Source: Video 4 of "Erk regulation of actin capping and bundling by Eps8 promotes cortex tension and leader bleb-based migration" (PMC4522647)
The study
The authors ask how Eps8, a protein that both bundles and caps actin filaments, affects the actin cortex, cell shape and migration of human cancer cells confined without adhesion. They deplete Eps8 by siRNA, put back normal or mutant versions, and film the cells.

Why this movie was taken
It tests the actin bundling activity of Eps8. The cell is a human A375 melanoma cell (B-Raf V600E) depleted of its own Eps8 by siRNA and expressing mouse Eps8 with the L757A/K759A mutations, which block bundling (label 'Eps8 dbund'). The mutant carries the green fluorescent protein Emerald, shown here in greyscale: brighter means more mutant Eps8. The cell is confined between uncoated glass and an agar pad. Single panel, spinning disk confocal, central Z-plane. The printed clock runs from 0 to 600 s over 121 frames, about 5 s apart. Scale bar 5 µm.

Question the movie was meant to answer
When Eps8 cannot bundle actin, what protrusions does a confined cell make, how large are they and how do they change over time, and where is the mutant protein found?

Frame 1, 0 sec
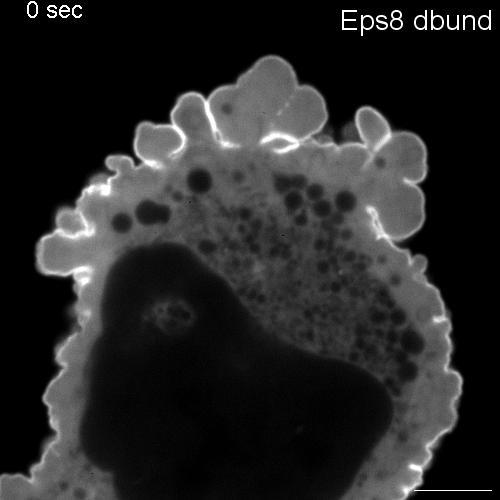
A confined melanoma cell is held in shape by its cortex, a thin actin and myosin II mesh tied to the plasma membrane. Myosin tension pressurises the cytoplasm, and where the membrane detaches or the cortex breaks, pressure inflates a bleb. A new actin cortex normally assembles under the bare membrane and contracts to pull the bleb back. Without adhesion, cells can migrate by keeping one large, stable leader bleb. Eps8 caps and bundles actin filaments, and here the only intended version lacks bundling, so the movie asks whether bundling is needed to build a large leader bleb.

At the start the cell is already blebbing, with no single dominant bleb. Rounded lobes, mostly about 2 to 5 µm across, crowd one end, some joined into clusters, while the flanks carry only small bumps and scallops. The mutant Eps8 still lines the cell edge and bleb rims, so losing bundling has not abolished its cortical recruitment. It is strongest at bleb bases and in clefts between neighbours, probably dense or folded cortex, though two apposed cortices would also add signal. Paler rims on the largest lobes may mark younger, thinner cortex. Mutant Eps8 also fills the cytoplasm but is largely excluded from the big indented nucleus and from round vesicles.

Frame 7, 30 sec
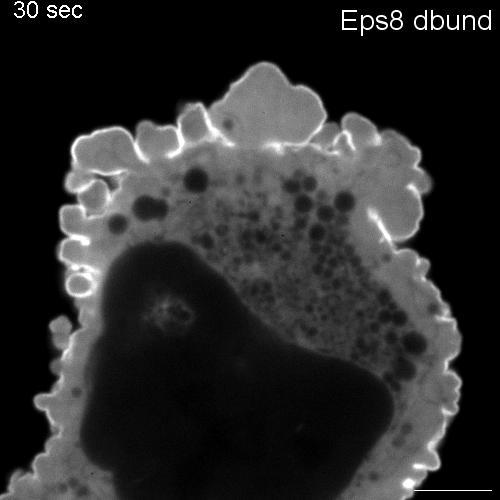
The cell keeps making new blebs at separate sites instead of feeding one. Between 5 and 10 s a bleb about 4 µm wide inflates beside the upper left cluster, with no distinct mutant Eps8 rim. A rim appears by 15 s and brightens to 30 s while the bleb barely grows. This supports paler rims marking younger cortex: mutant Eps8 joins the edge within seconds, probably as actin reassembles, so recruitment does not need bundling. The bleb's initial faintness may partly reflect its lying outside the focal plane.

A small side bleb buds from it at 15 s, and another fills the gap below by 30 s, while older blebs on that flank shorten. In the central cluster, the broken line between lobes fades, probably old cortex disassembling. The lobes now form one protrusion about 7 µm wide, more angular and slightly shorter, perhaps because its new cortex is starting to contract.

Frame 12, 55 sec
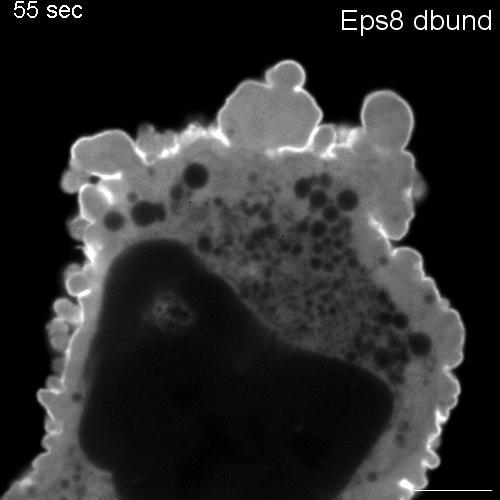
The cell is cycling through blebs, starting new ones while retracting old ones, so pressure is released at many short-lived sites. At 35 s a bleb, finally about 2.4 µm wide, pops from the tip of the central protrusion. By 40 s another, about 3 µm wide, inflates from the upper right cluster. Both first appear faint with little or no rim, gain a mutant Eps8 rim within about 5 s, then barely grow. This repeats the earlier sequence, and rebuilt cortex probably halts expansion. A line of mutant Eps8 across the larger bleb's base fades by 55 s, consistent with old cortex disassembling.

Older small blebs on both sides of the central protrusion collapse into bright, crumpled remnants, as do some on the left flank. Myosin contraction probably folds and concentrates their cortex. Retraction therefore apparently proceeds without Eps8 bundling, unless other bundlers or leftover endogenous Eps8 suffice. The central protrusion's body also narrows and shortens slightly, supporting contraction, and has not become a growing leader bleb.

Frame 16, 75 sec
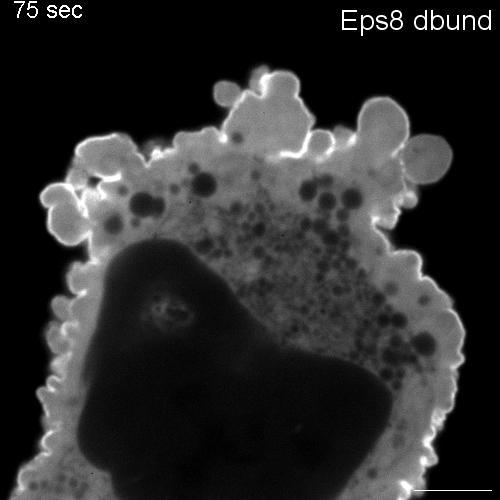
The cell continues its bleb cycle, and blebs that have acquired cortex now serve as platforms for new ones. By 60 s a bleb about 2.7 µm wide inflates from the left flank with little mutant Eps8 at its edge. By 65 s it has a distinct rim and a smaller daughter bleb on its side. Both are strongly rimmed by 75 s and barely larger, again fitting rapid cortex assembly that stops expansion. The older bleb behind them crumples into bright folds, as does the lower lobe of the upper right cluster.

The central protrusion narrows from about 6.6 to 5.8 µm, yet sprouts small blebs at its tip and shoulder. A nearly rimless bleb about 3 µm wide also bursts from the upper right cluster at 75 s. Contraction probably raises pressure that escapes wherever the cortex is locally weak. Beside the central protrusion, crumpled cortex swells into a low bulge and its bright signal thins, so a retracted site can expand again.

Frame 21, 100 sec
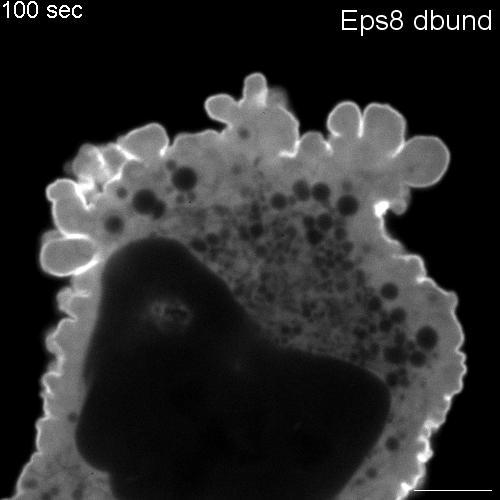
The cell keeps moving pressure release from site to site, still without a leader bleb. At 80 s a bleb about 3 µm wide inflates from the crumpled remnant beside the upper left cluster, strengthening the idea that retracted cortex can fail again. Others appear on the upper right cluster at 85 s and below the left-flank bleb at 90 s, the latter reaching about 3.5 µm long. Each starts faint, gains a mutant Eps8 rim within about 5 to 10 s and then grows little, as does the bleb that burst out at 75 s.

Meanwhile the central protrusion narrows from about 5.8 to 4.7 µm and its main tip lobe withdraws. Small blebs below the upper right cluster condense into one intense spot, probably cortex compacted by myosin. The older upper left lobe crumples, then fainter bulges emerge from it at 100 s. Mutant Eps8 still marks the new left-flank bleb's base, so its old cortex has probably not yet disassembled.

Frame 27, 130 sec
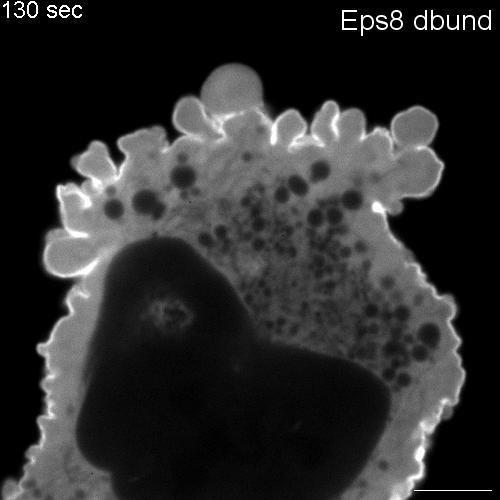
The cell is still dispersing its pressure, now failing in quick succession around the central protrusion. A bleb appears on the upper right cluster at 105 s, and others open in the clefts beside the central protrusion at 115 and 120 s and on its opposite shoulder at 125 s. Each starts faint and gains a mutant Eps8 rim within about 5 to 10 s, then stays at roughly 1.5 to 3 µm.

Meanwhile the central protrusion's finger-like tip withdraws, probably by cortical contraction. By 130 s a bleb about 4 µm wide bursts from that end. It has almost no mutant Eps8 rim, while a bright, ragged line crosses its base. This suggests membrane detached from old cortex left behind, though it is too early to call it a leader bleb.

The upper right lobes shrink or crumple. The line at the left-flank bleb's base has now opened toward the cytoplasm, consistent with delayed disassembly of old cortex.

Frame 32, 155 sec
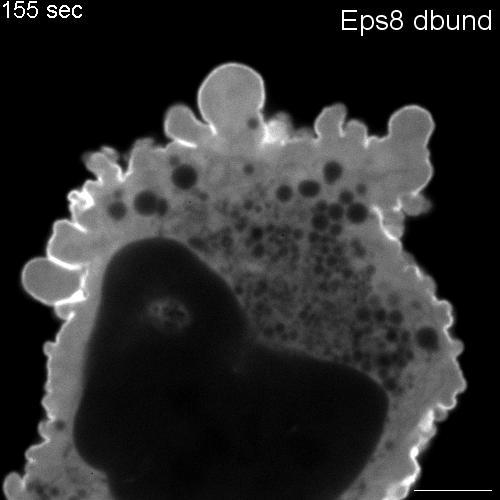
The cell turns its newest large bleb into cortex-lined protrusion, then releases pressure elsewhere rather than enlarging it into a leader bleb. The central bleb gains a mutant Eps8 rim by 135 s, and the bright line across its base clears by about 145 s, probably as old cortex disassembles. A vesicle then sits in its neck, so the base is open to cytoplasm. Yet it stays about 4 µm wide and its tip does not advance: an open base alone does not produce sustained growth, and rebuilt cortex probably restrains it. Beside it, a smaller bleb collapses into a bright clump of mutant Eps8.

On the left flank, a faint bud at 145 s gives way to a nearly rimless bleb by 150 s and a rimmed one nearly 4 µm long by 155 s. Bright cortex still marks its base, while older neighbours shrink or crumple. Two upper right lobes fuse as the line between them fades, and small blebs open below, around the formerly compacted spot.

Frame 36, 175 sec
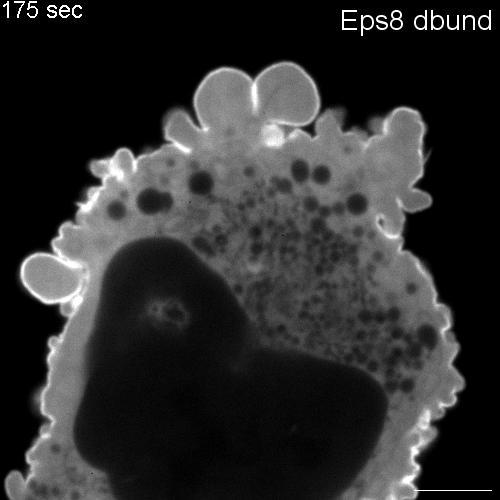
The cell adds a second large bleb by breaching the cortex of the first, so even its biggest protrusion becomes a site of renewed failure instead of a growing leader bleb. By 165 s a bleb about 3.7 µm wide has burst from the central bleb's side without a mutant Eps8 rim. A thin rim forms by 170 s and strengthens by 175 s, when the bleb is only about 4.2 µm wide. The central bleb withdraws and narrows slightly, through contraction or pressure relief. A bright partition remains between the two, probably persisting cortex or two apposed rims, but it opens at its lower end. The compacted clump nearby stays intact.

Below the upper right cluster, the bright line at a small bleb's base frees one end and curls into a hook. This suggests old cortex can tear and recoil under tension as well as disassemble. That cluster narrows and crumples, while a side bleb there gains a rim. The left-flank bleb's rim brightens without growth.

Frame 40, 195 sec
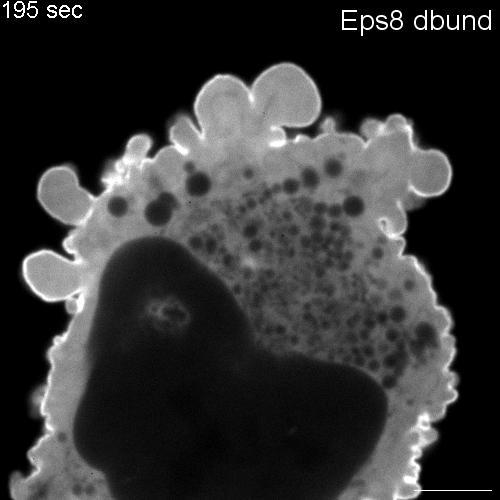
The cell again splits its pressure release between sites, and its twin central blebs merge at the base without growing into a leader bleb. On the outer side of the upper right cluster, a faint bud at 180 s becomes a bleb about 3 µm wide, with a mutant Eps8 rim by 190 s. On the left shoulder, crumpled cortex first flattens into a smooth edge. A rimless bleb nearly 4 µm long then bursts from it between 185 and 190 s and gains a rim by 195 s. Fully retracted cortex can therefore fail again, and the bright line still crossing the base suggests that membrane detached from it.

The partition between the central blebs shortens to a notch, probably as old cortex disassembles or recoils. The older one withdraws about 0.5 µm while its neighbour barely changes, perhaps receiving its cytoplasm. The compacted clump beside them reopens into a small rimmed lobe, and the left-flank bleb's base line largely clears, roughly 40 s after that bleb appeared.

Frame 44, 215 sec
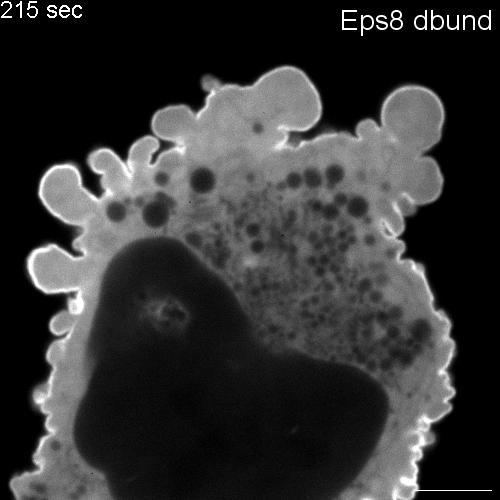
The cell is still opening new release sites faster than it enlarges any one of them. By 205 s a bleb about 3.8 µm wide bursts from the crumpled tip of the upper right cluster, with no distinct mutant Eps8 rim and a bright line at its base. That line largely fades by 210 s while a rim forms, so clearance of old cortex can be much faster than the roughly 40 s at the left flank. Even with this opened base, the bleb is only about 4 µm wide at 215 s, again suggesting that new cortex limits it.

Retracted cortex also fails again: the upper left remnant inflates a bleb at 200 s and unfolds into a curved, rimmed lobe. Beside the central protrusion a lobe crumples, then a bleb bursts out at 210 s, reaching about 3 µm with a rim by 215 s.

The notch between the twin central blebs flattens as the older one withdraws about 0.7 µm. A vesicle enters their shared base, but its neighbour does not enlarge, weakening the idea that it receives the displaced cytoplasm.

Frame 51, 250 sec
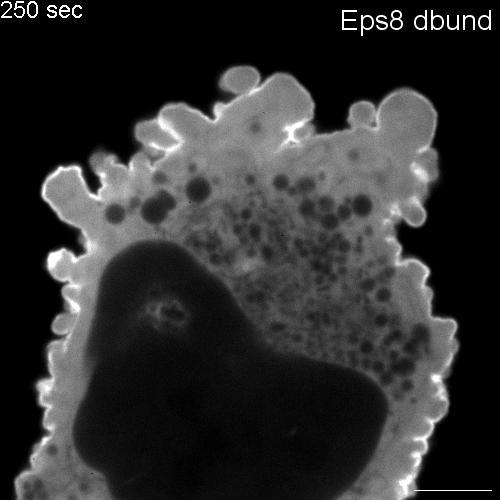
Retraction now dominates on the cell's left side while fresh blebs still open elsewhere, so no protrusion wins. The left-flank bleb, formed at 150 s and open at its base since about 195 s, withdraws its tip by about 1.2 µm, mostly after 225 s, and ends a little over 2 µm long. Its rim of mutant Eps8 brightens and thickens as it does so, consistent with myosin compacting cortex. Inflation takes about 5 s, whereas the tip retreats at only about 2 to 3 µm per minute, as expected for contraction of an assembled actin network. The left-shoulder bleb and central protrusion become angular, with little change in length, perhaps an earlier stage of contraction.

The central cleft's cortex gathers into a bright branched fold. By 240 s a faint bleb emerges below the protrusion's side lobe and then gains a rim, with bright cortex still at its base; another, about 2.7 µm wide, inflates beside the protrusion's tip between 245 and 250 s.

The upper right bleb stays near 4 µm despite its open base, while the lobe below it crumples.

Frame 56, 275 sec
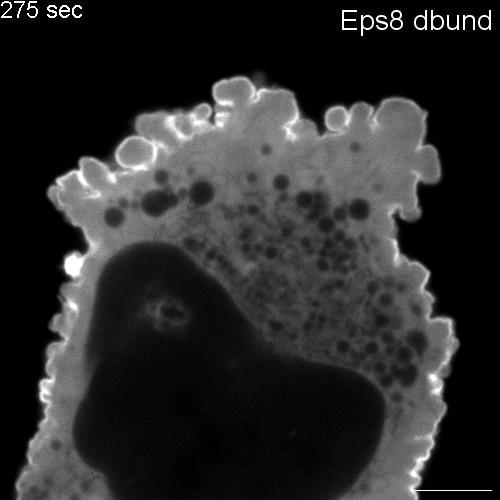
The cell completes a retraction on its left flank while new blebs open elsewhere, so it still dissipates pressure instead of building a leader bleb. The left-flank bleb, already down to about 2 µm, collapses by 275 s into a compact knot of intense mutant Eps8. That completes its slow withdrawal and fits contraction concentrating the cortex without Eps8 bundling.

The left-shoulder bleb follows, shortening and wrinkling at its tip. At 255 s the cleft beside it fills with a faint bleb that gains a rim by 260 s; bright lines still flank it, probably old cortex or apposed rims. Beyond it, a bleb about 2.4 µm wide appears by 270 s and is strongly rimmed by 275 s, with a bright line across its base.

The central protrusion withdraws about 1 µm, and the upper right bleb flattens and retracts about 0.6 µm. Smaller blebs, about 1.5 to 2.3 µm, form beside the upper right bleb. Even open-based protrusions therefore eventually contract, again suggesting that rebuilt cortex overcomes sustained inflow.

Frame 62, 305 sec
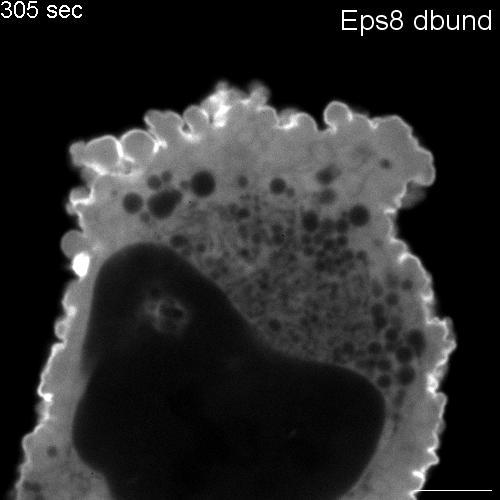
The cell is dismantling its largest protrusions while its left side reopens, so sites exchange roles without a leader bleb emerging. The central protrusion's lobes shrink into a bright tangle of mutant Eps8 by 305 s, probably cortex folded by contraction. A small finger that pops from its tip at 280 s gains a rim by 285 s, then withdraws within about 20 s. The upper right bleb retracts another micrometre or so, and its side bleb now joins it broadly as the line between them disappears.

On the left shoulder, the earlier bleb flattens by 290 s as a faint bleb emerges above its bright cortex. The new bleb has a rim by 295 s and reaches about 3 µm, but its base line persists at 305 s, so cortex replacement outside precedes clearance inside. A rimless bleb about 1.7 µm wide also opens beside the intact left-flank knot at 305 s. Strongly compacted cortex therefore does not prevent failure immediately next to it, perhaps where the membrane is less firmly attached.

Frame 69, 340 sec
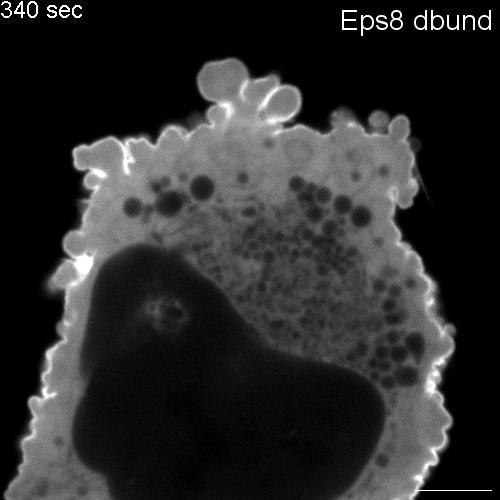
The cell reverses the collapse at its centre by starting a new generation of blebs from the contracted tangle, so this site is reused but still feeds several small protrusions. At 310 s a faint two-lobed bleb emerges, its neck probably partly out of focus, and has a mutant Eps8 rim by 315 s. A nearly rimless neighbour is present by 330 s and rimmed by 335 s, at only about 2.5 µm. A third bleb, faint at 335 s, reaches about 3.4 µm at 340 s with a thin rim. The bright tangle meanwhile opens into a rimmed lobe by 330 s, then shrinks again, suggesting that compacted cortex can unfold.

Around the left-flank knot, the 305 s bleb gains a rim without much growth and another opens below, so failure recurs on both sides. The left-shoulder base line clears by about 330 s, leaving a free-ended remnant. The upper right bleb's outer edge retracts about 1 µm while small blebs sprout from its top, again consistent with contraction driving pressure out through local weak points. From 335 s this retreating edge also carries a thin, straight spike about 2.5 µm long, perhaps a membrane tether or retraction fibre, or a filopodium.

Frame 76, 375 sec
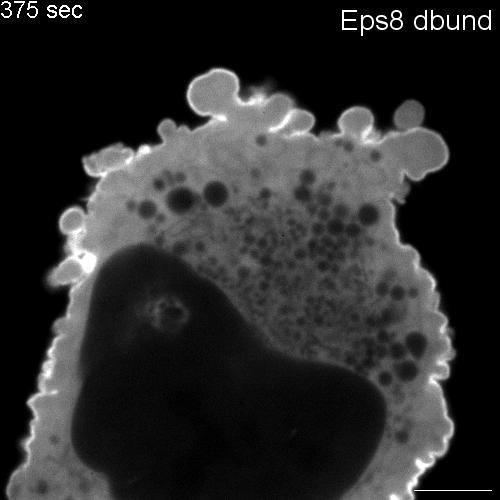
The cell shifts its pressure release to the upper right, where the cortex fails over a wide area but still forms no leader bleb. At 345 s a rimless bleb about 3 µm across bursts from the side of the flattened lobe, while the old cortex remains as a line across its base. A thin rim of mutant Eps8 forms by 350 s and the base opens by 360 s, so clearance of old cortex is quick here. The bleb then stays at roughly 3.4 µm despite its wide neck, again suggesting that new cortex limits it. At 375 s a faint, rimless bleb about 2 µm wide appears beside it. A thin spike below it stays visible until 370 s and is gone by 375 s, through retraction or loss of focus, so such spikes are rare, short-lived companions of the blebs.

At the centre, the newest bleb's rim strengthens without growth while its middle neighbour crumples into a bright, ragged mass by 360 s. A faint bud emerges next to the other lobe at 370 s and is rimmed by 375 s.

The left-shoulder bleb flattens into folded cortex. Above the persistent left-flank knot, the older bleb gives way to a faint one that is rimmed by 365 s, so failure keeps recurring next to compacted cortex.

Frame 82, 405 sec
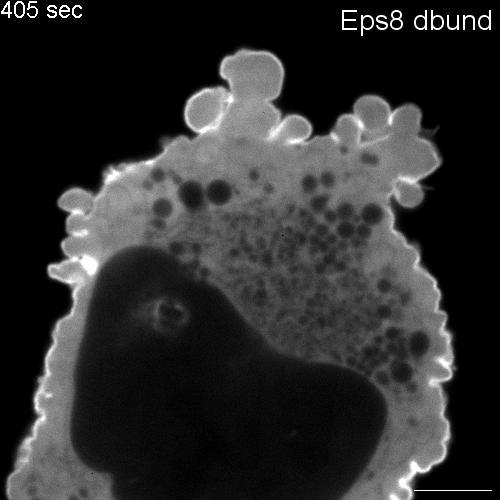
The cell lets its most compacted central cortex fail again, producing one of its larger blebs, but new cortex quickly limits it. At 385 s a rimless bleb about 3 µm across bursts from the bright, ragged mass. By 390 s it is about 4 µm wide with a thin rim of mutant Eps8, and the mass beneath has largely cleared by 395 s, opening the base. Old cortex is therefore probably dismantled or torn within about 10 s here, yet the bleb's width then holds near 4 µm as its rim strengthens. The older lobe beside it rounds up and shrinks slightly.

On the upper right, the 375 s bleb gains a rim by 380 s and joins the larger lobe, which retracts about 0.5 µm and turns angular. Blebs about 2 µm wide open below it at 380 s and beside it from 395 s. The left-shoulder remnant flattens into a bright patch as a new rimmed bleb tops the left-flank row by 405 s, so release remains dispersed.

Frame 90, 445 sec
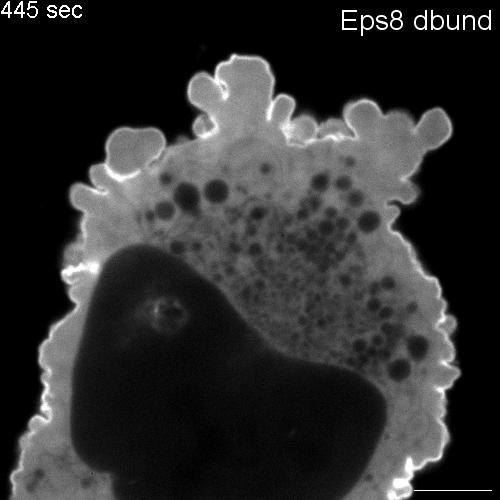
The cell returns to its flattened left shoulder for its next large release, so contracted cortex again becomes a failure site without starting a leader bleb. A small bud emerges there by 420 s and is rimmed by 430 s. A broad, rimless bleb about 3.8 µm wide is then present beside it at 440 s. By 445 s mutant Eps8 lines its edge while a bright line still spans its base, so new cortex again forms before the old is cleared.

At the centre, a faint bleb at 410 s is rimmed by 420 s and stays near 2 µm, while the older lobe below shrinks from nearly 3 to about 1.5 µm. The large bleb narrows slightly and its tip becomes scalloped, consistent with early contraction. The lobes in the cleft toward the upper right crumple, then small blebs reopen there.

On the upper right, a base line clears and a bleb about 2.2 µm wide, faint and rimless at 435 s, has a thin rim by 440 s and a stronger one by 445 s without growing. The left-flank row flattens around its persistent knot.

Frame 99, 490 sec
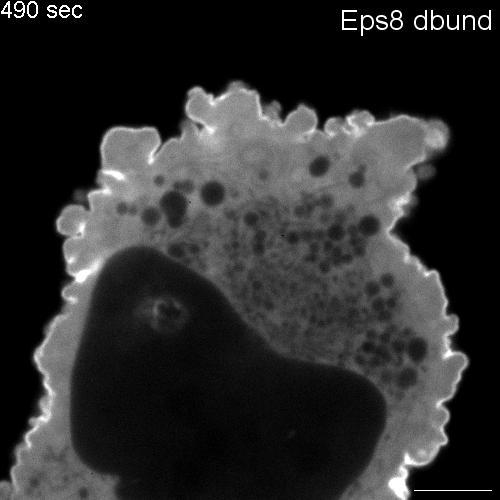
Retraction now dominates at the cell's blebbing end: even its largest bleb contracts after its base has opened, and no leader bleb forms. The large central bleb's tip withdraws about 2 µm over the interval, and its body narrows from about 3.7 to 3 µm. The scalloped outline seen at 445 s was therefore probably early contraction. Small buds appear at its tip as it shortens, as if contraction pushes pressure through local weak points.

The left-shoulder bleb's base line breaks at one end from about 450 s and has largely opened by 470 s, leaving a bright remnant of mutant Eps8 at the other. The bleb stays near 3.8 µm and turns square, again suggesting that its new cortex restrains it. On the upper right, lobes crumple into an angular protrusion, and the side bleb shrinks to a bright, blurred knob.

New release is modest: a faint left-flank bleb at 450 s is rimmed by 460 s at about 2 µm, above the persistent knot.

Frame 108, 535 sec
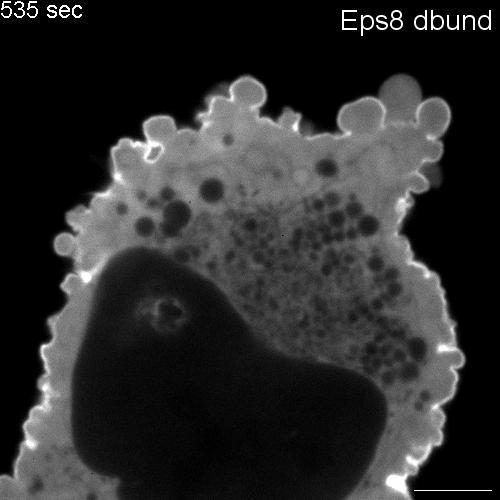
The cell swings back from retraction to pressure release, and the contracted upper right protrusion breaks into several separate blebs instead of a leader bleb. Small lobes there collapse into a bright fold by 500 s, and at 505 s a nearly rimless bleb about 3 µm wide bursts over it. Mutant Eps8 lines its edge by 510 s, while the fold remains across its base until at least 520 s and clears by 530 s. The bleb then holds its width despite the open base, again pointing to new cortex as the limit. The blurred tip knob gives way to a faint bulge, then a rimmed bleb about 2 µm wide by 530 s. At 535 s a rimless bleb nearly 3 µm wide appears between these two, with only faint cortex at its base.

Elsewhere, the square left-shoulder bleb narrows to about 2.4 µm and wrinkles, consistent with contraction. A bleb fills its neighbouring cleft, leaving a dark pocket ringed by mutant Eps8, probably trapped external space. At the central bleb's tip, a small bud rises at 505 s, gains a rim and already shrinks by 520 s. At 525 s a separate rimless bleb bursts beside it and is rimmed by 530 s, at only about 2 µm, so even this one tip starts a second bleb instead of enlarging the first.

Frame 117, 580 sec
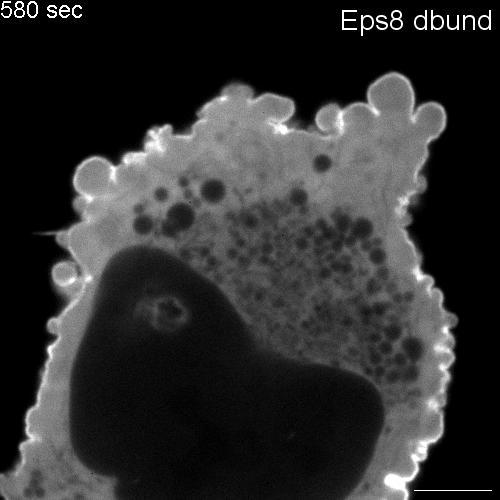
The cell keeps trading contraction on its left shoulder for new release nearby, so its pressure still does not collect into a leader bleb. At 540 s a rimless bleb about 2.5 µm wide bursts between the left shoulder and left flank. By 550 s mutant Eps8 rims it, and it stays that size to 580 s. The left-shoulder bleb meanwhile collapses into a crumpled tuft of mutant Eps8, and the dark pocket beside it closes by about 565 s, consistent with contraction squeezing out external space.

On the upper right, the 535 s bleb gains a rim by 540 s and holds near 3 µm despite its open base, while its left neighbour narrows. The central tip bleb flattens as another opens beside it by 570 s.

The left-flank knot finally thins by 580 s as a small rimmed bleb rounds up there, so even long-lived compacted cortex can be remodelled. A thin spike from a shrinking lobe above may be a membrane tether or a filopodium.

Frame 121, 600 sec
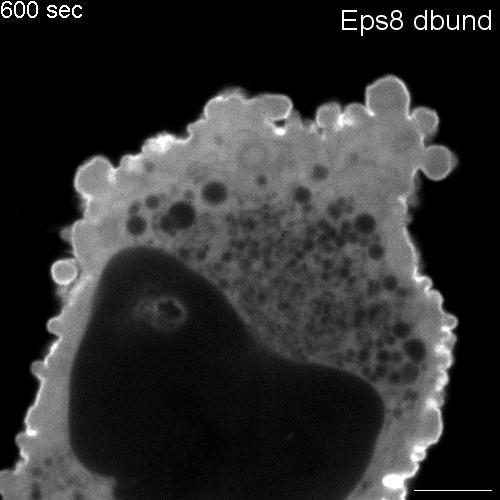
The cell ends the movie as it began, contracting some blebs while its cortex fails at fresh sites, with no leader bleb. On the upper right, the side bleb shrinks from about 2.1 to 1.6 µm, and just below it a faint bleb about 2.2 µm wide bursts through the smooth flank by 595 s. Mutant Eps8 thinly rims it by 600 s without much further growth. The largest bleb there stays just under 3 µm wide, while its small left neighbour contracts into brighter folds. At 600 s a faint bulge in the central cleft encloses a dark pocket, probably external space again. The left-shoulder tuft flattens, and the left-flank spike disappears, by retraction or loss of focus.

Over ten minutes, this cell made mostly 2 to 4 µm blebs that inflated within seconds and contracted over tens of seconds. Mutant Eps8 joined each new cortex and concentrated in folds, so recruitment did not require bundling. The missing leader bleb fits a need for bundling, but one cell without a wild-type comparison cannot prove it.

